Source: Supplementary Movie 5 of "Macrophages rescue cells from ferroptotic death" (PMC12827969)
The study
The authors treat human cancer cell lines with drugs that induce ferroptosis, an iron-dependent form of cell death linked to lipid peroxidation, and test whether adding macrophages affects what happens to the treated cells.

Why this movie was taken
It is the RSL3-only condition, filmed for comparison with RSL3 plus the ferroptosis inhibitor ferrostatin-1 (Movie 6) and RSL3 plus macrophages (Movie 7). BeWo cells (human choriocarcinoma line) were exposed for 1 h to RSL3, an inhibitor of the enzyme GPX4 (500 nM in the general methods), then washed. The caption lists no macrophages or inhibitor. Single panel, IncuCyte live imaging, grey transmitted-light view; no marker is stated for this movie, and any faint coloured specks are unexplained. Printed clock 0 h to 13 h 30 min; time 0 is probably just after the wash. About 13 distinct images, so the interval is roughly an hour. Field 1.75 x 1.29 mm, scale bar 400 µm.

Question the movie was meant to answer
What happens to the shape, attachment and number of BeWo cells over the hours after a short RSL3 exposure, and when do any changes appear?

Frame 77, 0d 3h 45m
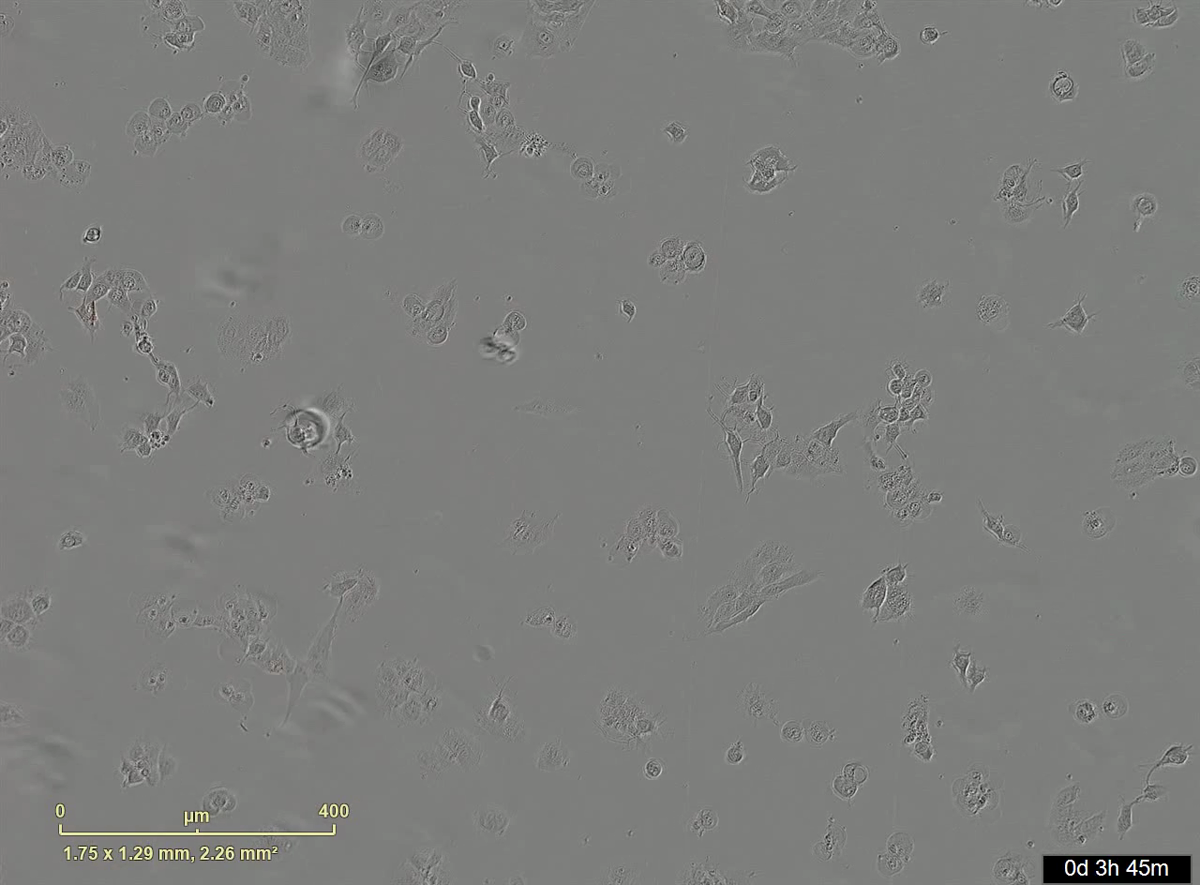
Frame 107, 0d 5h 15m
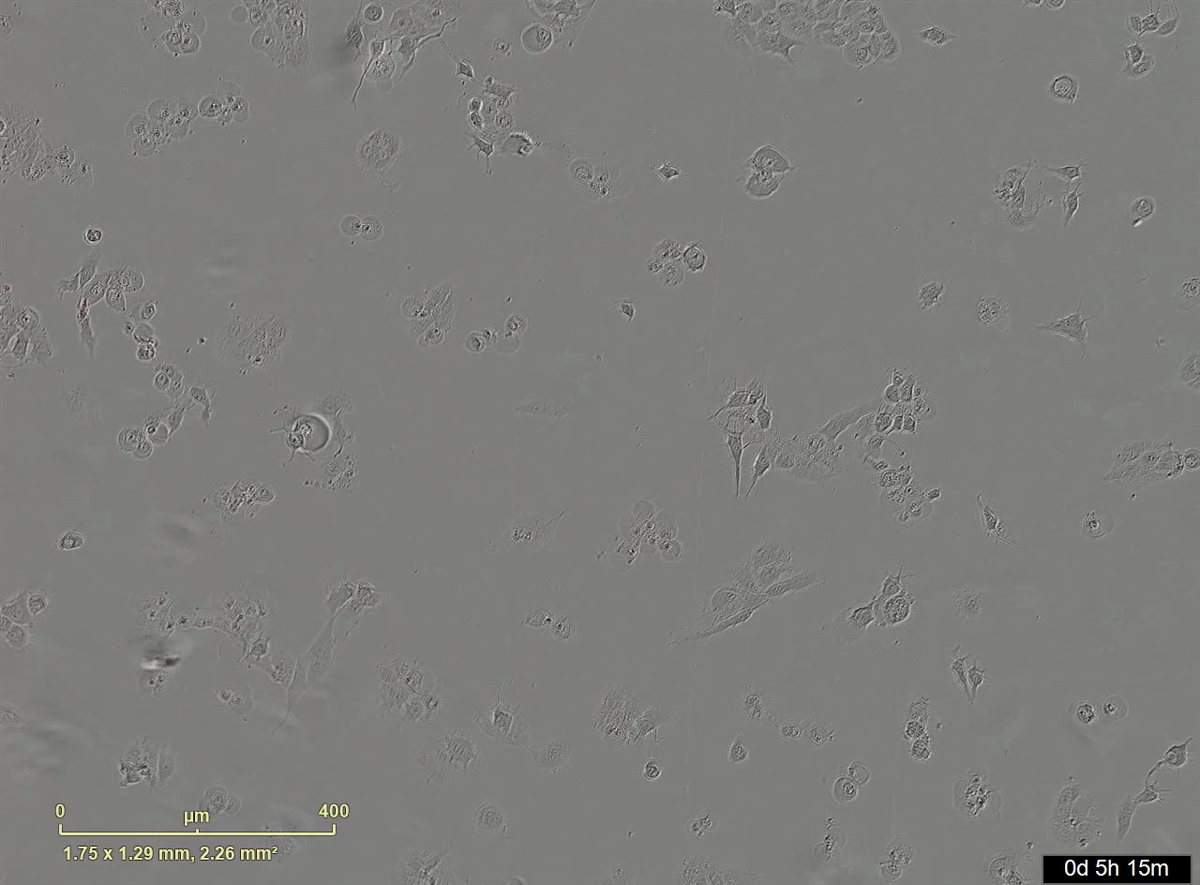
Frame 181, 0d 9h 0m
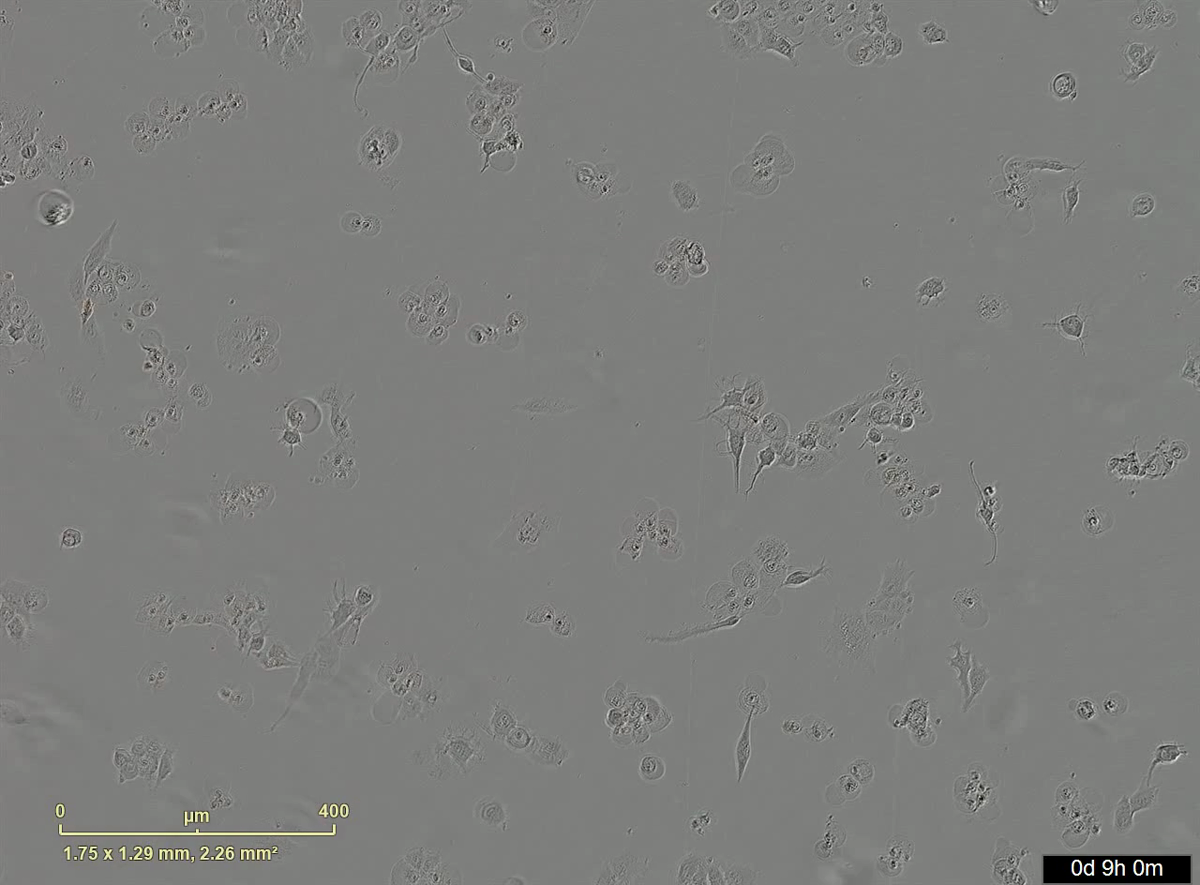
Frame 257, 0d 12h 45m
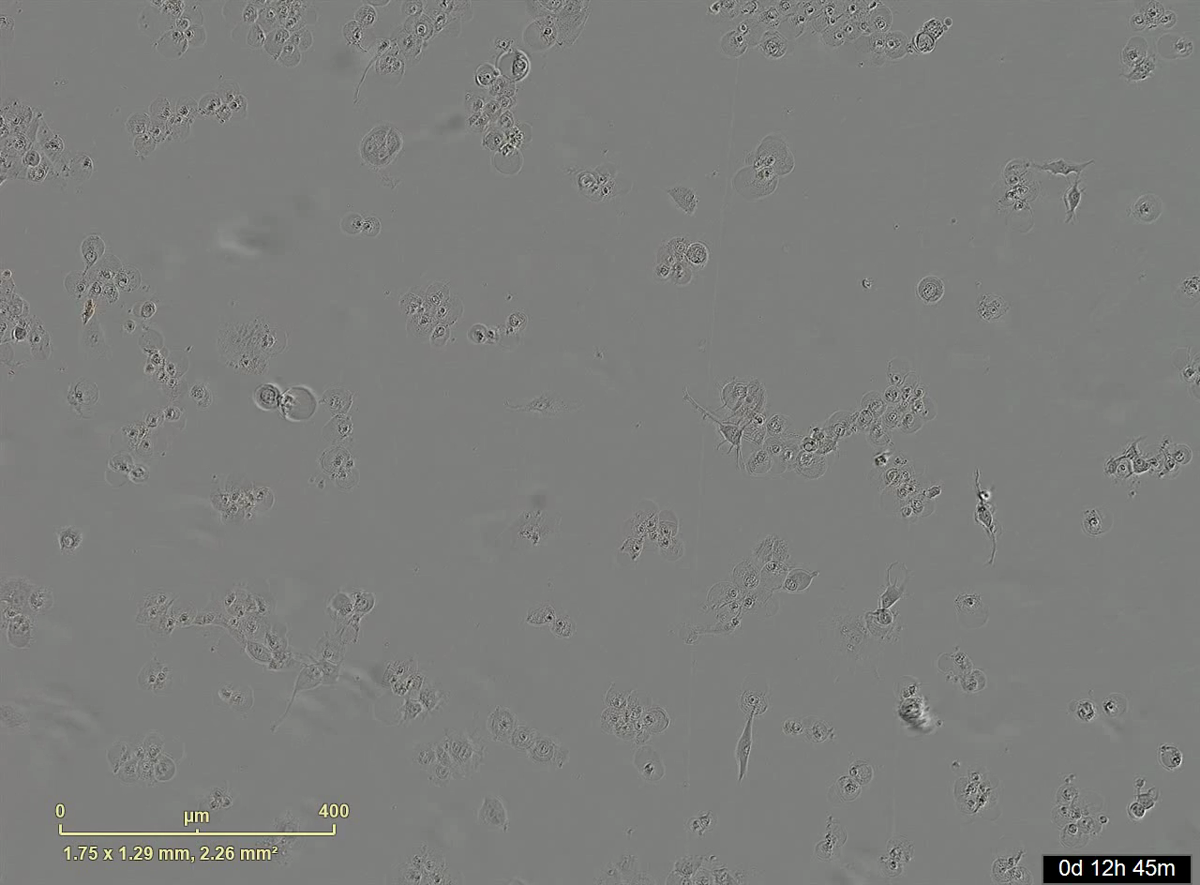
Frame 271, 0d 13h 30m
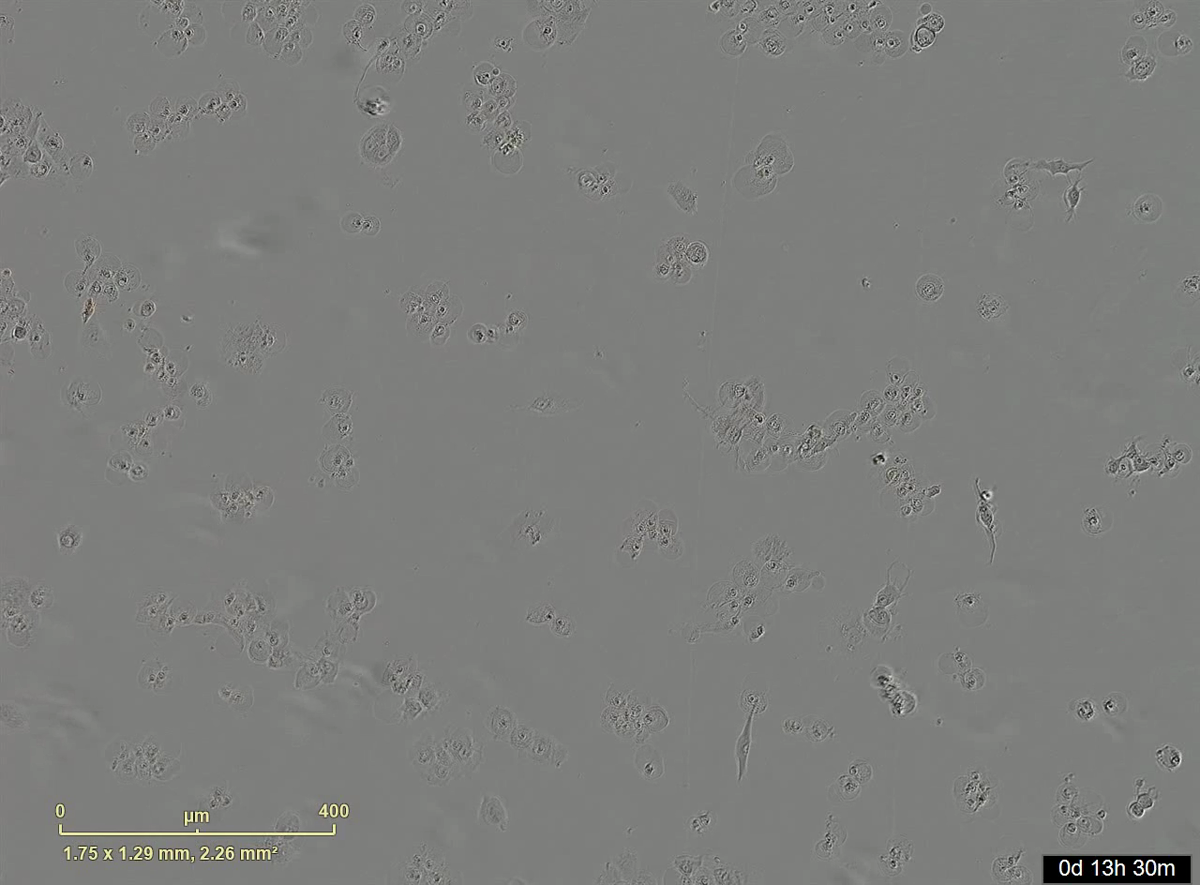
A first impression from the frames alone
The last cells to hold their shape are mostly isolated or elongated, while most contacting islands fail earlier. Seen: at 13 h 30 min most cells that still hold processes are single, bipolar or loosely paired, while most islands are pale-rimmed remnants. Known: in other epithelial cells, dense cadherin contact tends to protect from ferroptosis, and mesenchymal-like states are often more dependent on GPX4. The order here looks opposite on both counts. Inference: contact may help injury spread between BeWo neighbours, or elongated cells may be a subpopulation with more antioxidant reserve or less iron. The right-edge clump is an exception, so this is a tendency in one field.

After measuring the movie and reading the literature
Late surviving cells are a mix, not loners
After a drug that triggers ferroptosis, a few stretched, isolated-looking placental cancer cells do outlast many clusters, but three of the four clearest ones began touching another cell, and in this one field no overall link between starting contact and time of death could be detected.

Missing first: I did not count every island cell, scoring was unblinded, and no replicate RSL3-only field exists, so a modest effect of contact cannot be excluded.

BeWo cells exposed briefly to RSL3 die one after another over a day, each throwing out a thin-walled balloon and leaving a still, dark-centred remnant. The first reader saw thin, lone cells at 13.5 h among collapsed clusters and asked whether contact speeds ferroptosis or elongated cells resist it.

The cells are there, but the movie runs to 25.5 h. All four named examples balloon or collapse by about 18-20 h, whereas one flat, spread cell is intact at the end. At 13.5 h intact cells also include flat singles, a compact group and parts of several islands.

Their starting state weakens the rule. Of the four clear thin survivors, three touched another cell at 0 h. All four gained their long form later, although three were already oval. The cleanest case, one cell, was round until about 6 h, reached an aspect ratio near 3.8, then ballooned.

Across 64 scored objects, median ballooning was 9 h for 17 singles, 4.5 h for 11 pairs and 7 h for 36 islands (p=0.73), with no relation to starting area. Objects with an intact cell at 13.5 h were 6 of 28 singles or pairs and at least 6 of 36 islands (p=0.75). The interval is wide, about five hours either way. An automated map agreed with the scoring (rho 0.71) and saw no size effect.

Two results lean the other way. Central times later than 12.75 h occur in 6 of 28 singles or pairs but 1 of 36 islands (p=0.037), although averaging within islands favours that. Starting eccentricity correlates weakly with later death among singles and pairs (p=0.04, uncorrected).

Ferrostatin-treated and untreated fields lack the ballooning, as expected. The paper's Fig. 3 and text describe swelling and blebbing without per-cell timing, and the passages read do not treat contact or shape. Contact-dependent spread is published in other lines (PMC11947162).

In 9 of 11 pairs scored, the two cells balloon close together (1.1 h versus 6.0 h shuffled); the four later pairs alone give p=0.03. Spread and sister-cell similarity both fit, and neither was tested. What remains is most likely ordinary cell-to-cell variation caught in one late snapshot; the proposed rule is not supported in this field.

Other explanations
(1) Contact hastens ferroptosis. FOR: published in other lines (PMC11947162); the late-tail count above; 9 of 11 pairs scored for both cells balloon close together (mean gap 1.1 h versus 6.0 h shuffled, p=0.0001), and the 4 of 9 outside the earliest bins still do (2.4 versus 6.2 h, p=0.03). AGAINST: no overall delay in singles; 11 of 28 singles/pairs versus 8 of 36 islands gone by 3 h; 3 of 4 thin survivors began in contact; pair synchrony may be sister-cell similarity. About 0.17.

(2) Elongated cells are a pre-existing resistant subgroup. FOR: eccentricity p=0.04; 3 of 4 thin survivors oval at 0 h. AGAINST: 71 began round; 21 is lost early; elongated cells in islands 24, 36 and 52 balloon at about 5-13.5 h. About 0.15.

(3) Contact protects. FOR: fewer islands gone by 3 h. AGAINST: p=0.17, and no overall difference. About 0.05.

(4) Imaging artefact. Debris and small drift exist, but the named cells are trackable for hours. About 0.03.

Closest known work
PMC11947162 (passages read), nearest: GPX4-loss ferroptosis spreads to touching neighbours, depending on distance and alpha-catenin; RSL3-treated HeLa are more sensitive at higher confluency but insensitive at 100%. Same: the idea that contact spreads injury. Differs: optogenetic, HeLa/SCLC/HT29, tested by knockdown. Left as new here: only an unblinded description of pair timing in BeWo (9 pairs), with cause untested.
PMC8471828 (passages read): review in which contacts protect and mesenchymal state may sensitise.
Openings seen only: PMC11639682 (trigger waves), PMC11555046 (secreted lipids protect at high density), PMC8717939 (density and YAP).
No paper was found on BeWo contact or shape and ferroptosis timing.

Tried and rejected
Automated static map as sole evidence: neighbours and debris enter its window, so cross-check only. The first image failed registration, so outlines use 0.75 h. Excluded: debris, objects soon lost (8, 11, 21, 31, 39, 73), some edge objects (34, 62), ambiguous rounded cells (9, 49); early losses may be detachment or death, so singles may do worse or differently than scored. My first account said late elongation was acquired in general; closer views narrow this to four cells, three of them already oval at 0 h, and show that flat cell B was in line with another elongated cell, not alone. Lower spread of island times (Levene p=0.0001) is expected from averaging. Aspect ratios of 44 and 16 are unreliable because segmentation merges adjoining cells.

